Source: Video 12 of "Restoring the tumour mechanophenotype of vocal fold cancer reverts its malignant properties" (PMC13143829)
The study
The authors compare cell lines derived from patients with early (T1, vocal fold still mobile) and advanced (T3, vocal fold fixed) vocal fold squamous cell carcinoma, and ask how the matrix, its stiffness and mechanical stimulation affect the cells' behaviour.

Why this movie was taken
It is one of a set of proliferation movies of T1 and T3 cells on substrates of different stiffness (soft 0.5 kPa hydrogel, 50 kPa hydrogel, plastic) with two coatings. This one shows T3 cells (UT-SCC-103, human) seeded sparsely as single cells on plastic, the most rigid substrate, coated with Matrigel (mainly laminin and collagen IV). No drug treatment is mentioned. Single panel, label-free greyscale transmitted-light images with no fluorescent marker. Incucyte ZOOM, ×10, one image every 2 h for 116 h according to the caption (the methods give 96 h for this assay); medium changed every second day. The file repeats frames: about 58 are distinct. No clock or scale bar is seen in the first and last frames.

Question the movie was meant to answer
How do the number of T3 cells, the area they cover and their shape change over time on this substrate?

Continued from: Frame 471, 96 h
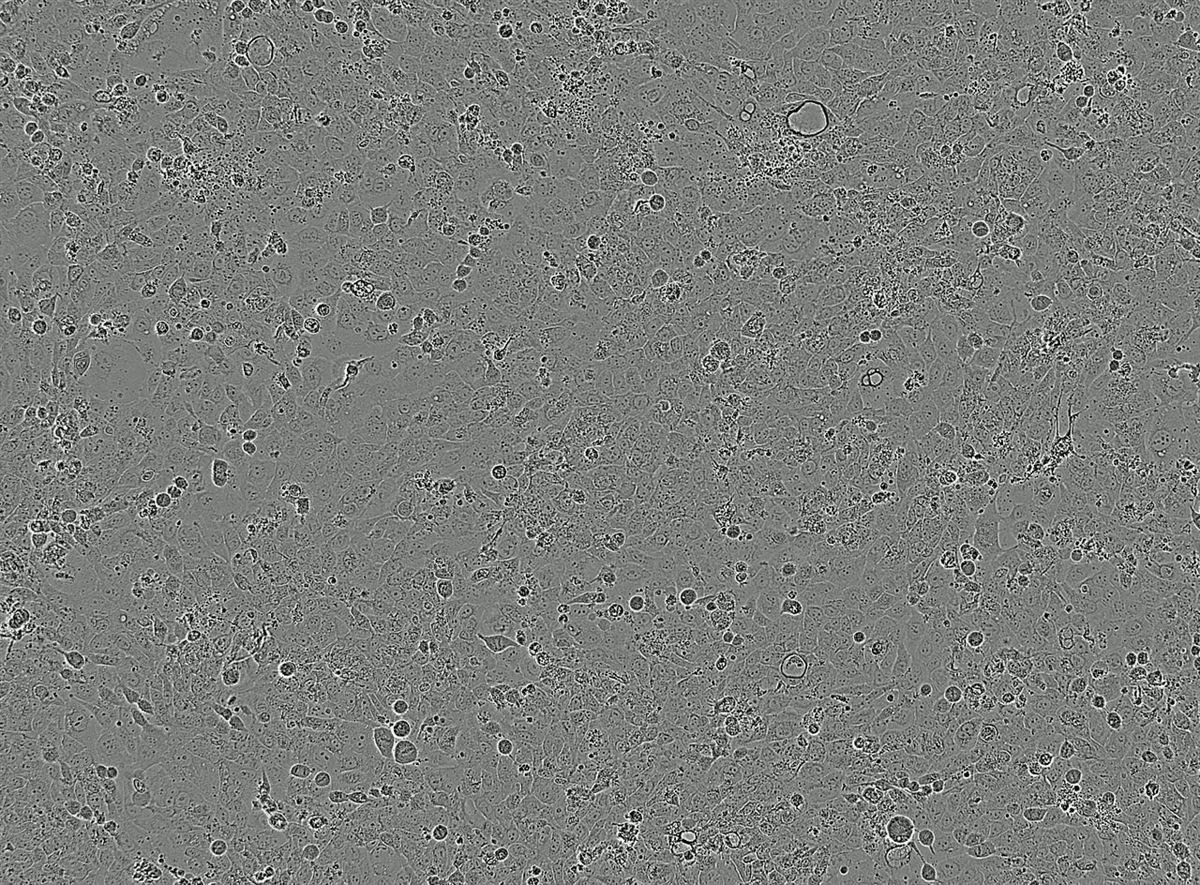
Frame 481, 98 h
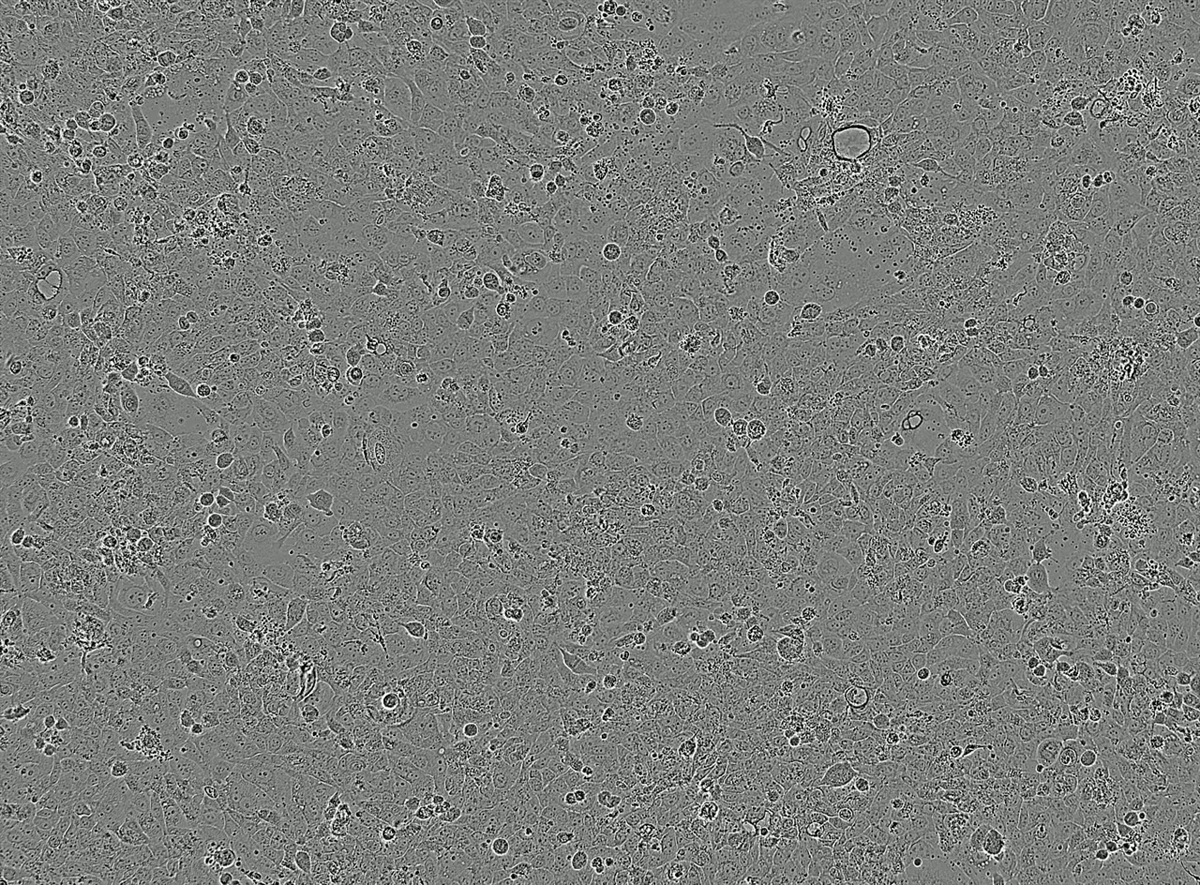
The carcinoma sheet stays essentially closed but keeps rearranging locally. Beneath the large vacuole, flat nucleated cells already present at 96 h have ridden along with it and spread, so their smooth, thin patch is now about twice as wide. A nucleus remains visible in it, so it is probably one or more broad, flat cells rather than bare plastic, perhaps spreading as neighbours or loose debris left.

Landmarks again advance toward the right edge, but not alike: cells in the upper part still slant strongly downward, while those along the lower edge run straight or slightly upward and gain more ground, and a round cell there may go almost twice as far as the large vacuole. The plate itself has not shifted along the flow, and no plate offset could give such a pattern, so it fits crawling, shearing cells, with extra drift possible for a loosely attached one.

The spiky mass has lost its clear long processes, and compact granular clumps lie about where it should have moved, as expected for a retracting, dying cell. The large vacuole keeps its size. Granular cover looks thinner on the right, perhaps through local dispersal or a medium change. Scattered round pairs still allow for mitosis, but net growth cannot be judged here.

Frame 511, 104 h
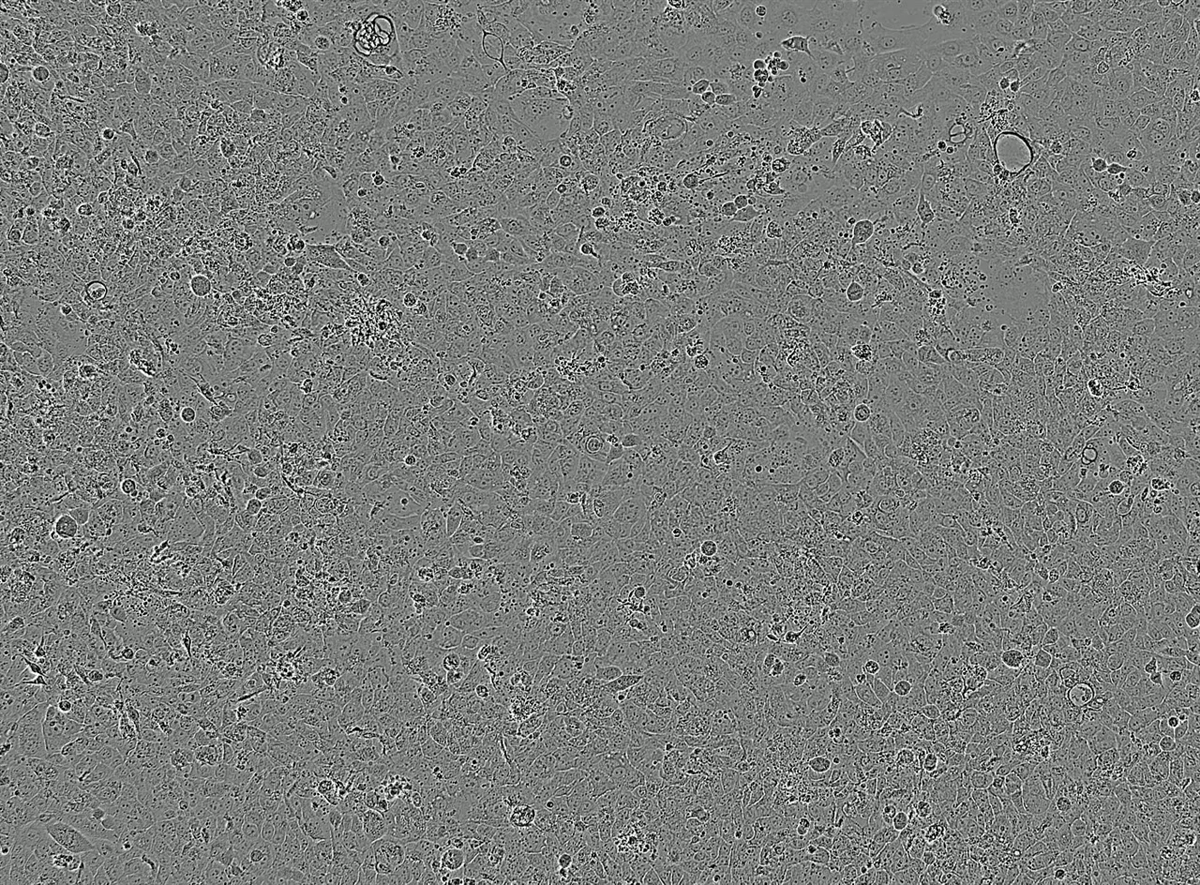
The closed carcinoma sheet keeps flowing and shearing. The large vacuole, the smaller one below it and the one near the lower edge all advance toward the right edge in every two-hour step, at a fairly even pace, but the lower one covers about a third more ground than the large one. Collective crawling with slippage between neighbours is the likeliest cause, since the plastic beneath stays in place along the flow. The thin, flat patch travels along with the large vacuole without closing, so it is part of the moving layer.

Vacuole fates diverge: the large one keeps its size, while one on the left shrinks, narrows to a slit by 102 h and is then no longer identifiable, probably having drained or collapsed.

Round cells are now fewer, perhaps from respreading, loss or less mitosis under crowding. Granular and spiky remnants increase on the left, suggesting death, but incoming cells keep replacing the sampled population, so net growth cannot be judged.

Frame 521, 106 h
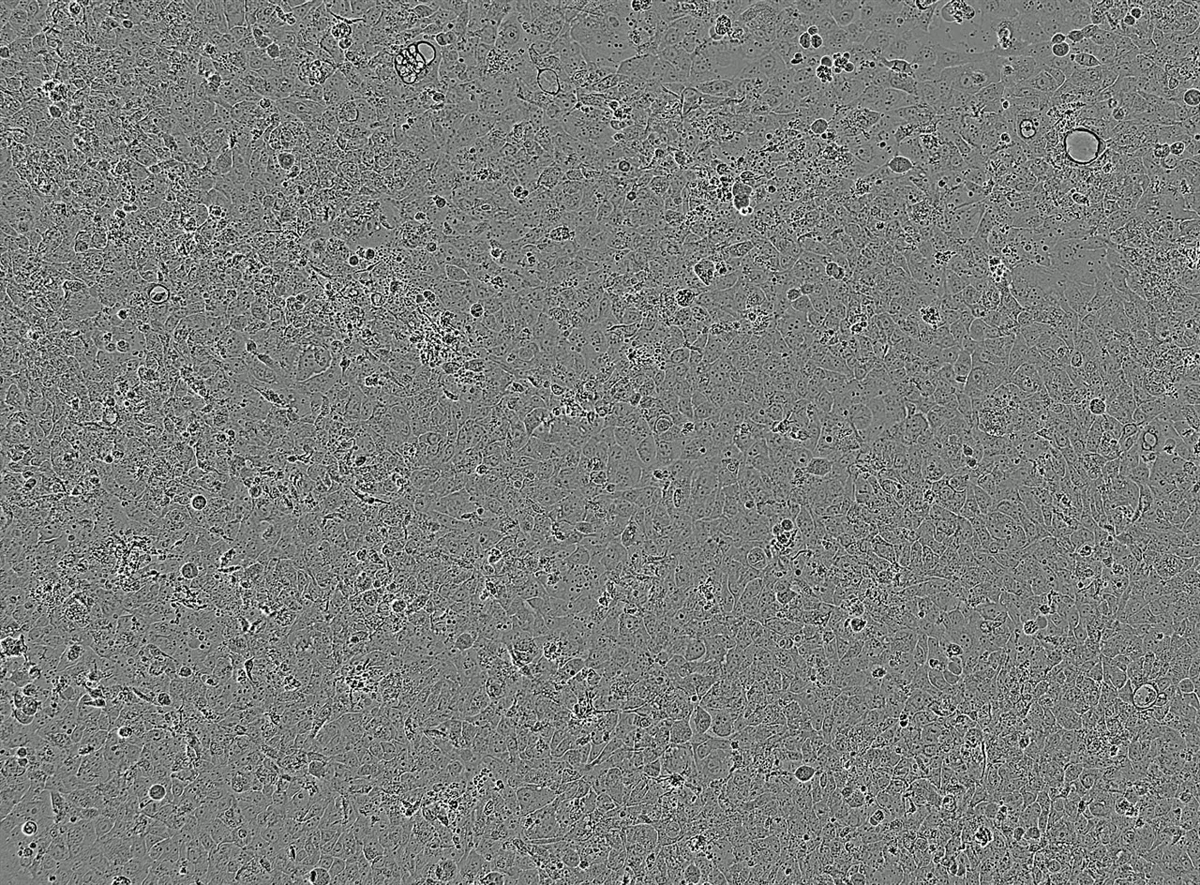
The carcinoma sheet stays closed and moves more like one coherent body. The large vacuole and the one near the lower edge now advance almost equally, so the one-third difference at 104 h was not a lasting rate difference. Motion still varies: the multi-vacuolated structure at the upper left covers only about two-thirds of that distance and veers down, while the right side runs nearly straight or slightly up. Such gradients fit collective crawling with internal shear over a plate that stays in place. If this is a full ×10 field, the pace approaches 50 µm/h, fast for a confluent epithelium, so loosened matrix anchorage or sliding of the whole layer is also possible.

The large vacuole keeps its size. Several prominent round cells on the left are no longer identifiable where the flow should have taken them, probably respread, divided or detached. Granular remnants persist and mostly ride along, so no change in net growth can be read here.

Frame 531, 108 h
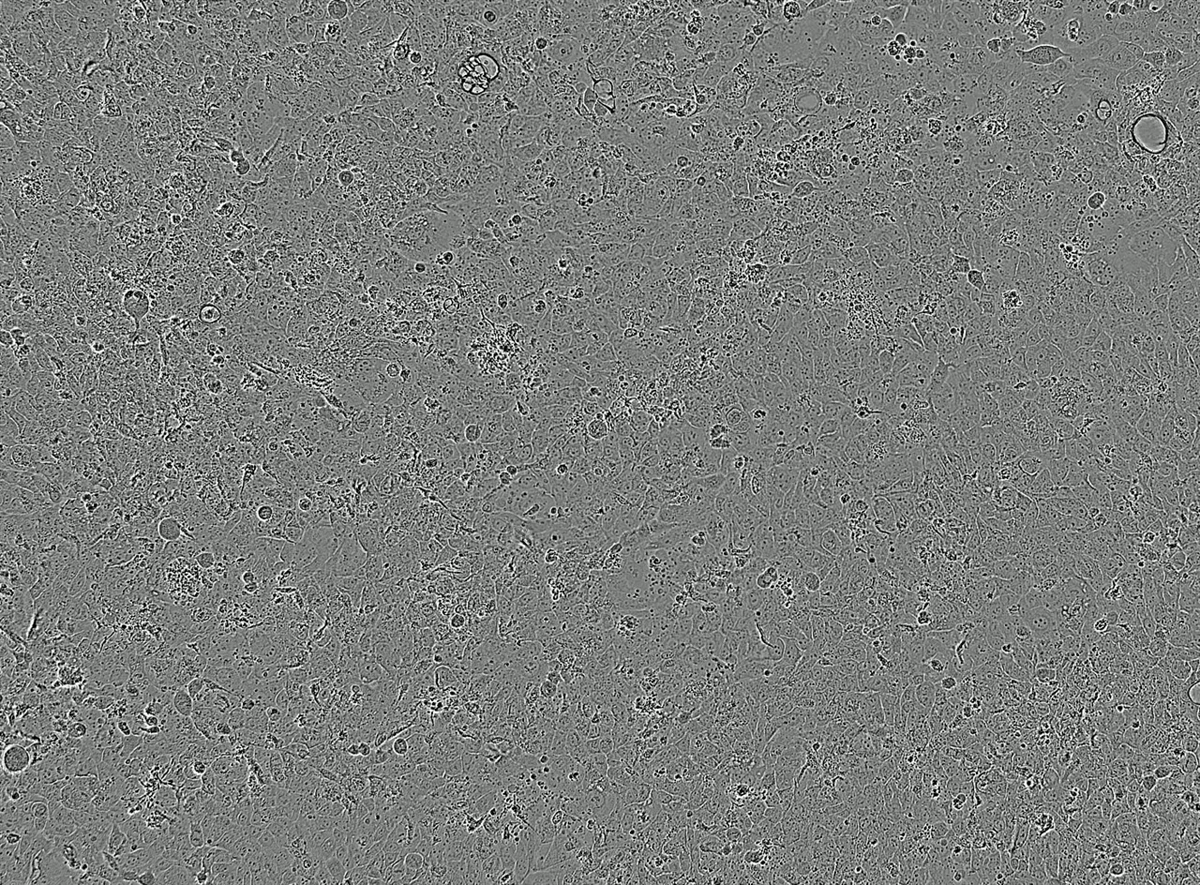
The carcinoma sheet keeps flowing toward the right edge and locally thins as it goes. Cells on the leading side gain the most ground; the large vacuole goes slightly less far than its neighbours, the multi-vacuolated structure at the upper left now nearly matches it, so its lag at 106 h was temporary, and cells further left cover about a quarter less than the leading ones. The layer is therefore being drawn out along its flow. Left-hand landmarks also veer down while the large vacuole rises slightly, so the sheet shears as it travels.

Smooth, thin patches are now more obvious left of and near the centre, one of them where granular, crowded cells should have arrived. Some contain visible nuclei, so they are probably stretched, flat cells. Uneven flow could pull the layer thin there, although loss of cells or debris would look similar; in the smoothest patch, a small bare gap cannot be excluded. At least one broad cell was already flat at 106 h and simply rode along.

The large vacuole keeps its size, and granular remnants persist. Net growth remains unreadable.

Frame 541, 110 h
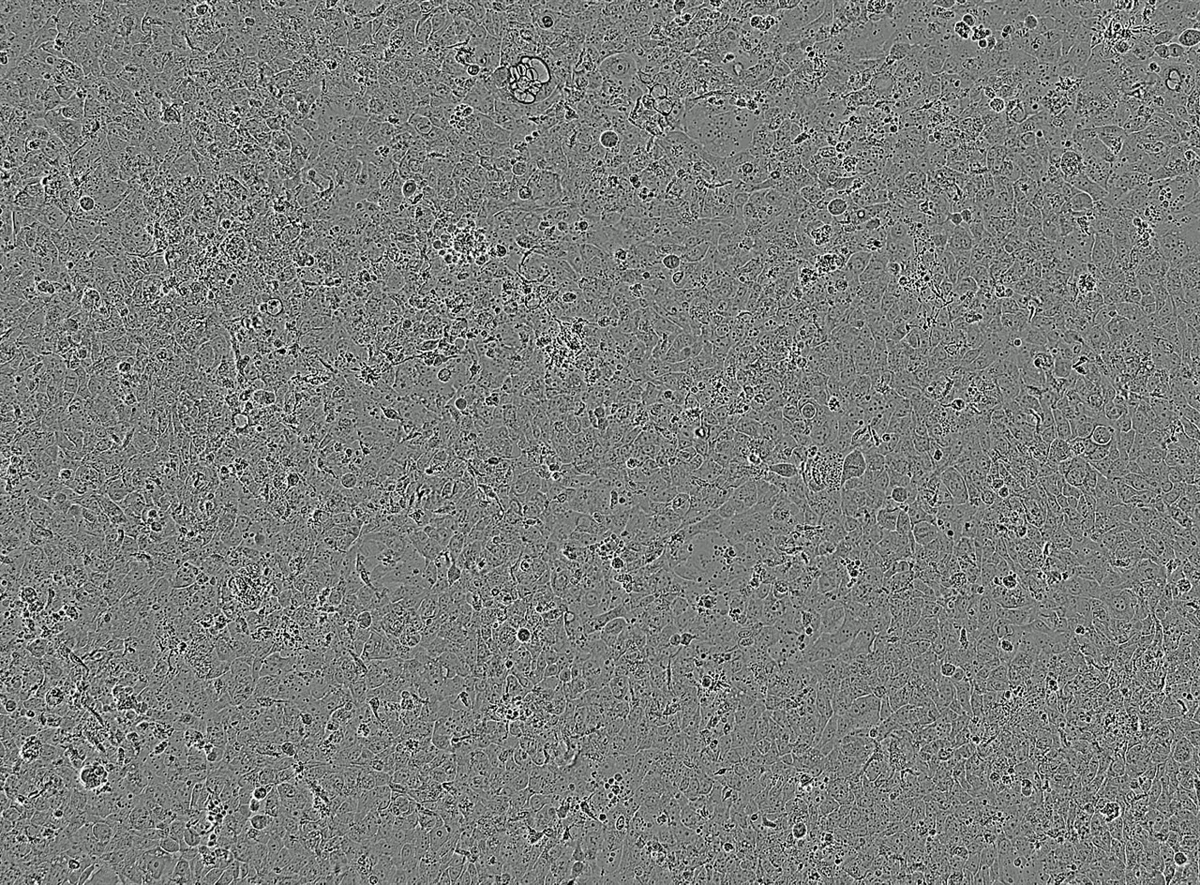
The carcinoma sheet stays closed and keeps flowing at an uneven pace. The round-cell cluster near the top and other cells on the leading side advance about a fifth further toward the right edge than the granular masses at the left, so the layer is still being drawn out along its flow. The multi-vacuolated structure covers less ground than either, roughly a quarter less than the leading side; its lag has returned after easing at 108 h, so local speed fluctuates. The left side still drifts down as the upper right rises. The top and bottom of the sheet keep the same pace, which a layer turning as one rigid piece would not show, so neighbouring cells are probably slipping past each other while staying coupled.

The large vacuole is no longer in view, as expected if the flow carried it out; this gives no sign of rupture. The multi-vacuolated structure has changed shape, its compartments probably deforming or merging. A balloon-shaped cell on the left is no longer identifiable and may have collapsed, respread or detached.

The thin patch left of centre travels with its neighbours and now has a clearer rounded border, favouring a broad, flat cell over bare plastic. Granular remnants persist, and net growth remains unreadable.

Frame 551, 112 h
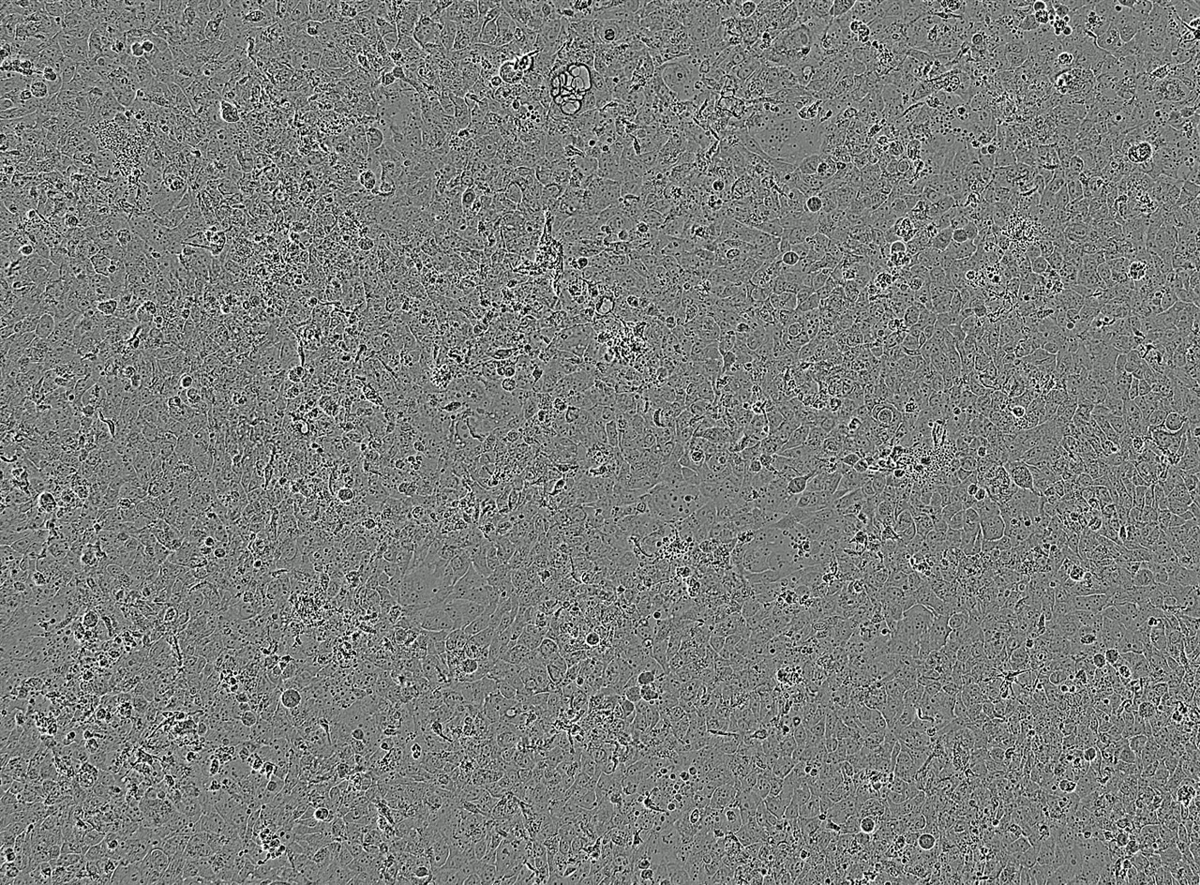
The carcinoma sheet stays closed and keeps sliding toward the right edge, with the leading side again ahead. Round cells right of centre and the cluster near the top cover roughly a fifth more ground than the granular masses on the left, while the multi-vacuolated structure lags again. Such a gradient, present since about 106 h, stretches the layer along its flow, which could help keep broad, thin cells flat. The left still veers down as the upper right rises, so the internal shear seen at 110 h continues.

The flat patch left of centre travels with the sheet, and the granular material over it has gone. It is still bordered by nucleated cells, with no sign of tearing. Nearby, a star-shaped granular remnant has lost its long process and become a compact ball, probably a dying cell retracting. The multi-vacuolated structure has rounder, more open compartments, perhaps through swelling or fusion.

Scattered round cells and debris persist, so continuing turnover is likely, but net growth remains unreadable.

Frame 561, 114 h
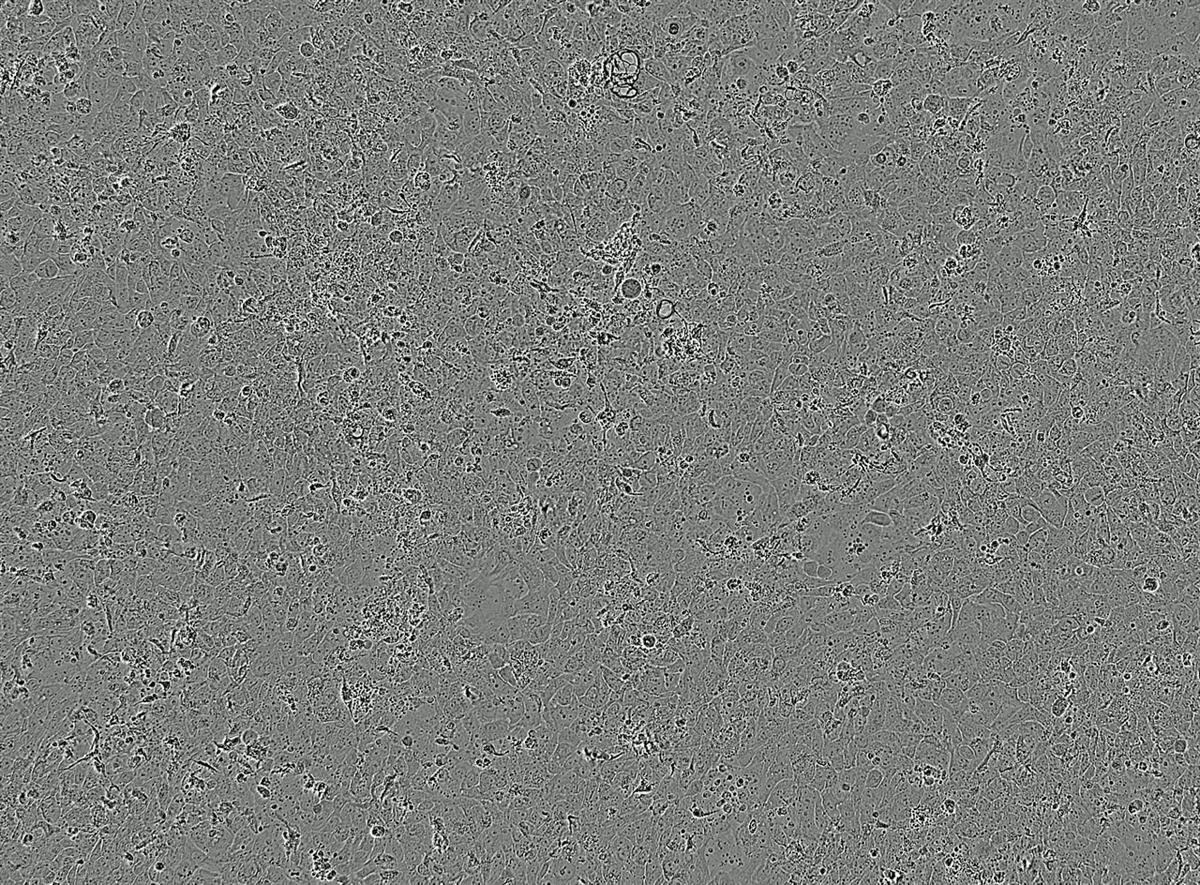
The closed carcinoma sheet keeps sliding toward the right edge with slippage inside it. The multi-vacuolated structure again advances slightly less than most landmarks, and the granular mass behind it has now caught up and lies against it, which fits local shear. Central and left-hand masses move almost equally and the leading side is only slightly ahead, so the stretching seen from about 106 to 112 h has weakened.

The multi-vacuolated structure now shows fewer, simpler compartments, probably through fusion, partial collapse or a change in its depth. Beside a small persistent vacuole, a large smooth sphere has appeared where no comparable round cell was clear; it could be mitotic rounding, swelling or a loose cell settling. Below it, a compact granular cell now has long processes, as expected if its body retracted while adhesions held.

The broad flat patch travels intact with its neighbours, so the layer still tolerates this shear without visible tearing. Debris remains abundant and net growth unreadable.

